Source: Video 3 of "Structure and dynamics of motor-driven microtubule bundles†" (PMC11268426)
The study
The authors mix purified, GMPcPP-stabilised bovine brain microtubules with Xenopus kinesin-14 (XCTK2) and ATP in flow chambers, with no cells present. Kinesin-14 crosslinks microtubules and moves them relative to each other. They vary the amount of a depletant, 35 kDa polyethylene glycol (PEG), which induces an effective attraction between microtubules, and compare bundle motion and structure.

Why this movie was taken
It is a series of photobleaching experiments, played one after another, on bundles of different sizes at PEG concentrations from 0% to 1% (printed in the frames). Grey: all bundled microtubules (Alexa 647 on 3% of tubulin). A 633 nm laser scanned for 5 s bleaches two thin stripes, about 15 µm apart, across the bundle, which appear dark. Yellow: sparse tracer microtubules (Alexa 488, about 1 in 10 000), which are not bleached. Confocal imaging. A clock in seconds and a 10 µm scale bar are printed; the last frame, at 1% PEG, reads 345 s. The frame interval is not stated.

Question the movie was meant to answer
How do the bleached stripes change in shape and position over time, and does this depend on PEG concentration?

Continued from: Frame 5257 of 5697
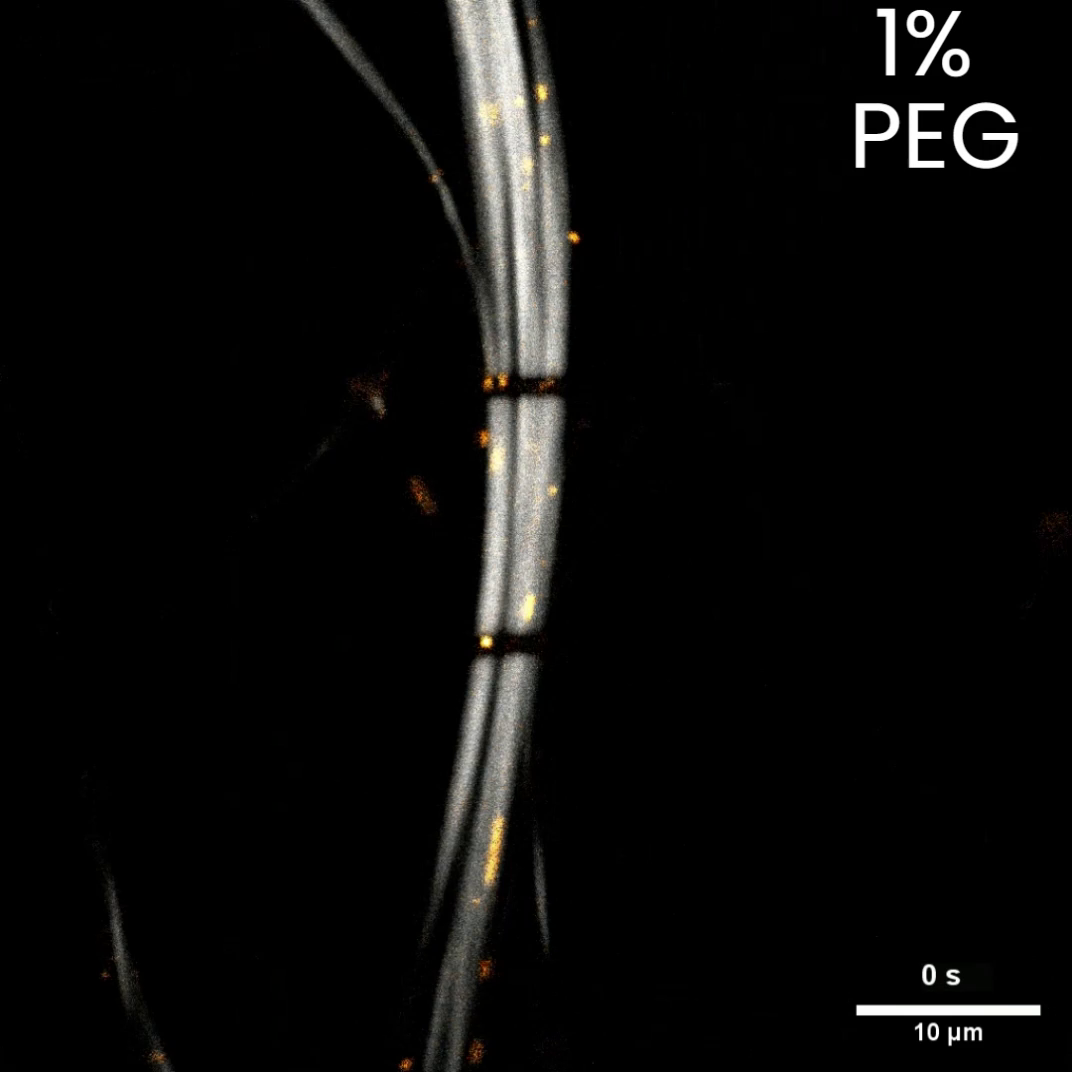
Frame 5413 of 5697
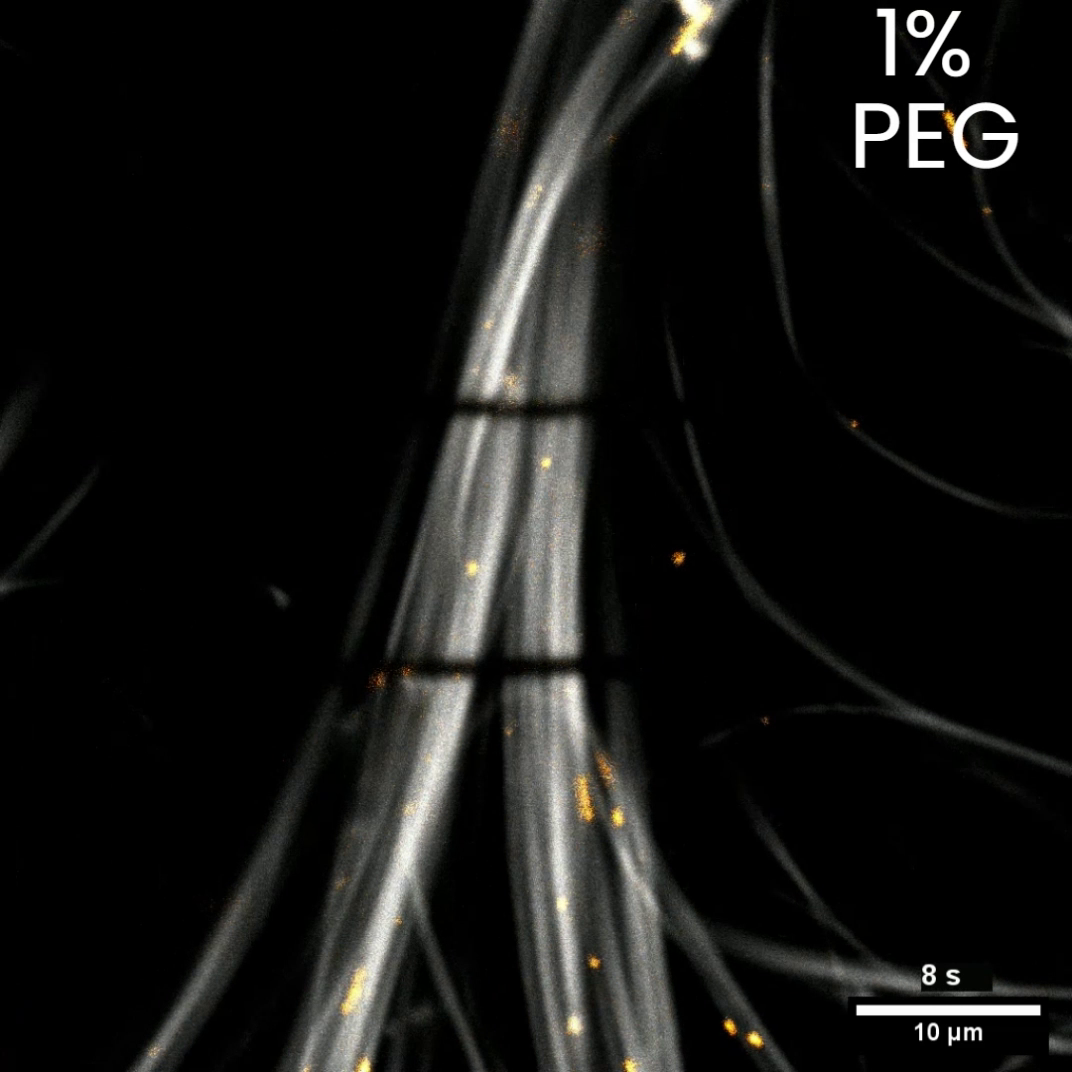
At 1% PEG, this tightly packed bundle shows little of the antiparallel interpenetration seen at low PEG, but it is not rigid: it slowly lengthens, and unequally between its strands. Its stripes stay single and still recognisable at 156 s, by which time bundles without PEG had split into wide pairs. In the thicker strand, two tracers hold nearly fixed distances from the stripes, and the stripes themselves separate only from about 14 to 15 µm. In the thinner neighbouring strand, tracers at its two stripes separate steadily from 14.2 to 16.5 µm, about 15 nm/s. Its upper end keeps pace with the thicker strand while its lower end falls about 2 µm behind, which tilts the lower stripe. XCTK2 therefore probably still slides filaments within and between the strands, slowly extending them. The upper stripe softens and fades sooner in the thinner strand, consistent with residual internal mixing there.

The bundle also travels about 10 µm, but detached aggregates beside it move almost equally, so this is bulk drift rather than sliding.

A broad, branching bundle is now 8 s into its run, with sharp single stripes about 14 µm apart, too early to judge.

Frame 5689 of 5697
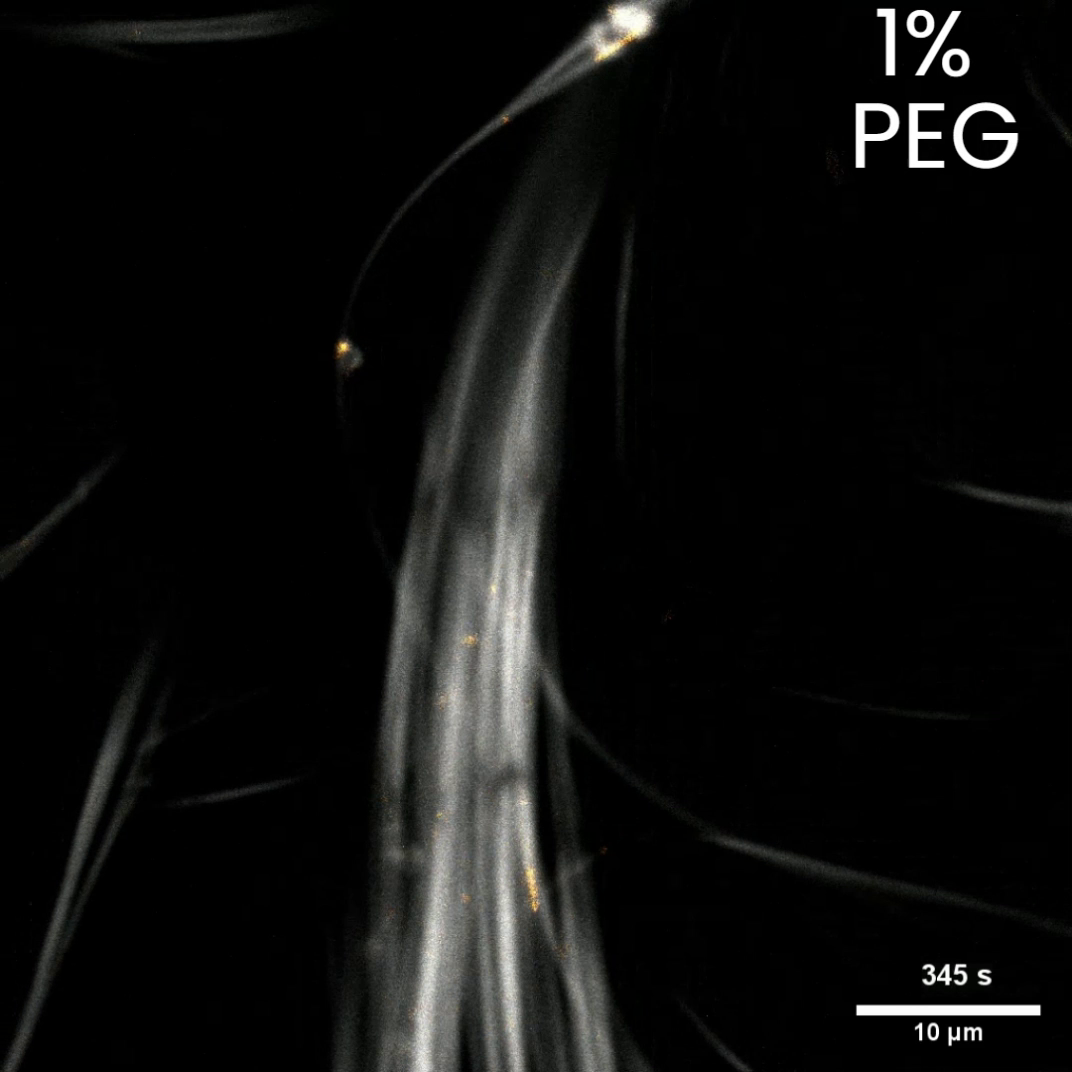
At 1% PEG, tightly packed microtubules in this branching bundle stay locked in places for nearly six minutes. In the inner right-hand strand, the lower stripe remains single at 345 s, although XCTK2 sliding at low-PEG rates would have separated its two populations by more than 10 µm. The bundle nevertheless lengthens as it moves toward the branches: the upper stripe shifts about 5 µm and the lower one 6–7 µm, so their spacing grows from 14 to about 15.5 µm, only about 4 nm/s. Slow antiparallel slip spread along the bundle would do this, though pull from the branches could contribute. On the left, the lower stripe runs about 1 µm ahead and blurs, suggesting shear between strands and residual internal mixing.

The branches also zip together, moving their fork farther than the stripes, probably through depletion and motor crosslinking. At the other end, a strand thins and peels away, still tethered to the large aggregate.

Across this series, PEG thus shifts activity from filament interpenetration toward slow slip between strands and slow lengthening, patchily from 0.3%; packing, friction and local polarity sorting could all contribute.

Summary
XCTK2 holds one stabilised microtubule while walking along another, sliding antiparallel neighbours apart. Bleached stripes mark where filaments started. Without PEG, each stripe became two lines, about 3.3 µm apart by 47 s and 6 µm by 110 s (roughly 50–65 nm/s). At 0.1–0.2% PEG, sliding continued at about 35–50 nm/s in narrow and broad bundles alike. Lines from the same population moved together while their spacing stayed near 14 µm or grew to about 15, so bundles stretched only modestly, and most marks blurred within 180–330 s. At 0.3%, some strands kept single, sharp stripes (84–353 s) while neighbours still interpenetrated, and shear appeared between strands at about 12 nm/s. At 0.5%, locked and mixing regions coexisted. At 1%, stripes mostly stayed single, one of them at 345 s, while strand groups slipped at 10–15 nm/s and slowly lengthened. Drift, bending and zipping were superimposed throughout. The weak attraction therefore probably shifts motor activity from filament-scale mixing to slow slip and extension of packed strands.

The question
The movie answers this partly: clearly for the trend, less so for rates and cause. At 0–0.2% PEG, stripes broaden, split into two lines and fade (frames 277, 997, 1813, 2245). At 0.3%, splitting or smearing coexists with persistent single stripes and offsets between strands (3505, 3805, 4093). At 0.5%, stripes variously persist or blur, often without visible pairs (4525, 4837, 5065). At 1%, they mostly stay single but stagger, tilt or move with their strands (5257, 5413, 5689). The distance between the two stripes often grows slowly, typically by up to a tenth and by more in one thin strand at 1%, so bundles extend even where stripes do not split. Varied bundle sizes, variable drift and an inconsistent scale bar limit the rates, and stripes cannot separate locking from uniform polarity.

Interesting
1. Locking is strand-by-strand at 0.3% PEG. Bright strands often keep stripes, but one bright strand mixed, so packing alone may not decide. In another bundle, sliding rose from about 27 nm/s beside a locked strand to 48 nm/s at the far edge (frame 4093). Local polarity sorting could contribute. I am confident of the patchiness, unsure of the cause. Polarity-marked microtubules combined with bleaching, plus electron microscopy or X-ray scattering for packing, would test this.

2. Sliding is often lopsided: one population nearly stands still while the other advances, as at 0.1% (frame 1345) and 0.2% (frame 3073). Unequal polarity, drag or anchoring to the network could explain it. The asymmetry is clear within the chamber, but its cause is a guess. Cutting bundle ends by laser while tracking both lines, with polarity measured, would separate these.

3. Tracer-labelled filaments on a loose strand at 0.2% form an arch by 75 s and a ring about 4 µm across by 232–269 s, which then brightens (frame 2569). Motor-driven buckling followed by self-adhesion is plausible, though flow could contribute; I am fairly sure the ring formed from that arch. Repeating without ATP, and varying PEG, would test motor and depletion roles.

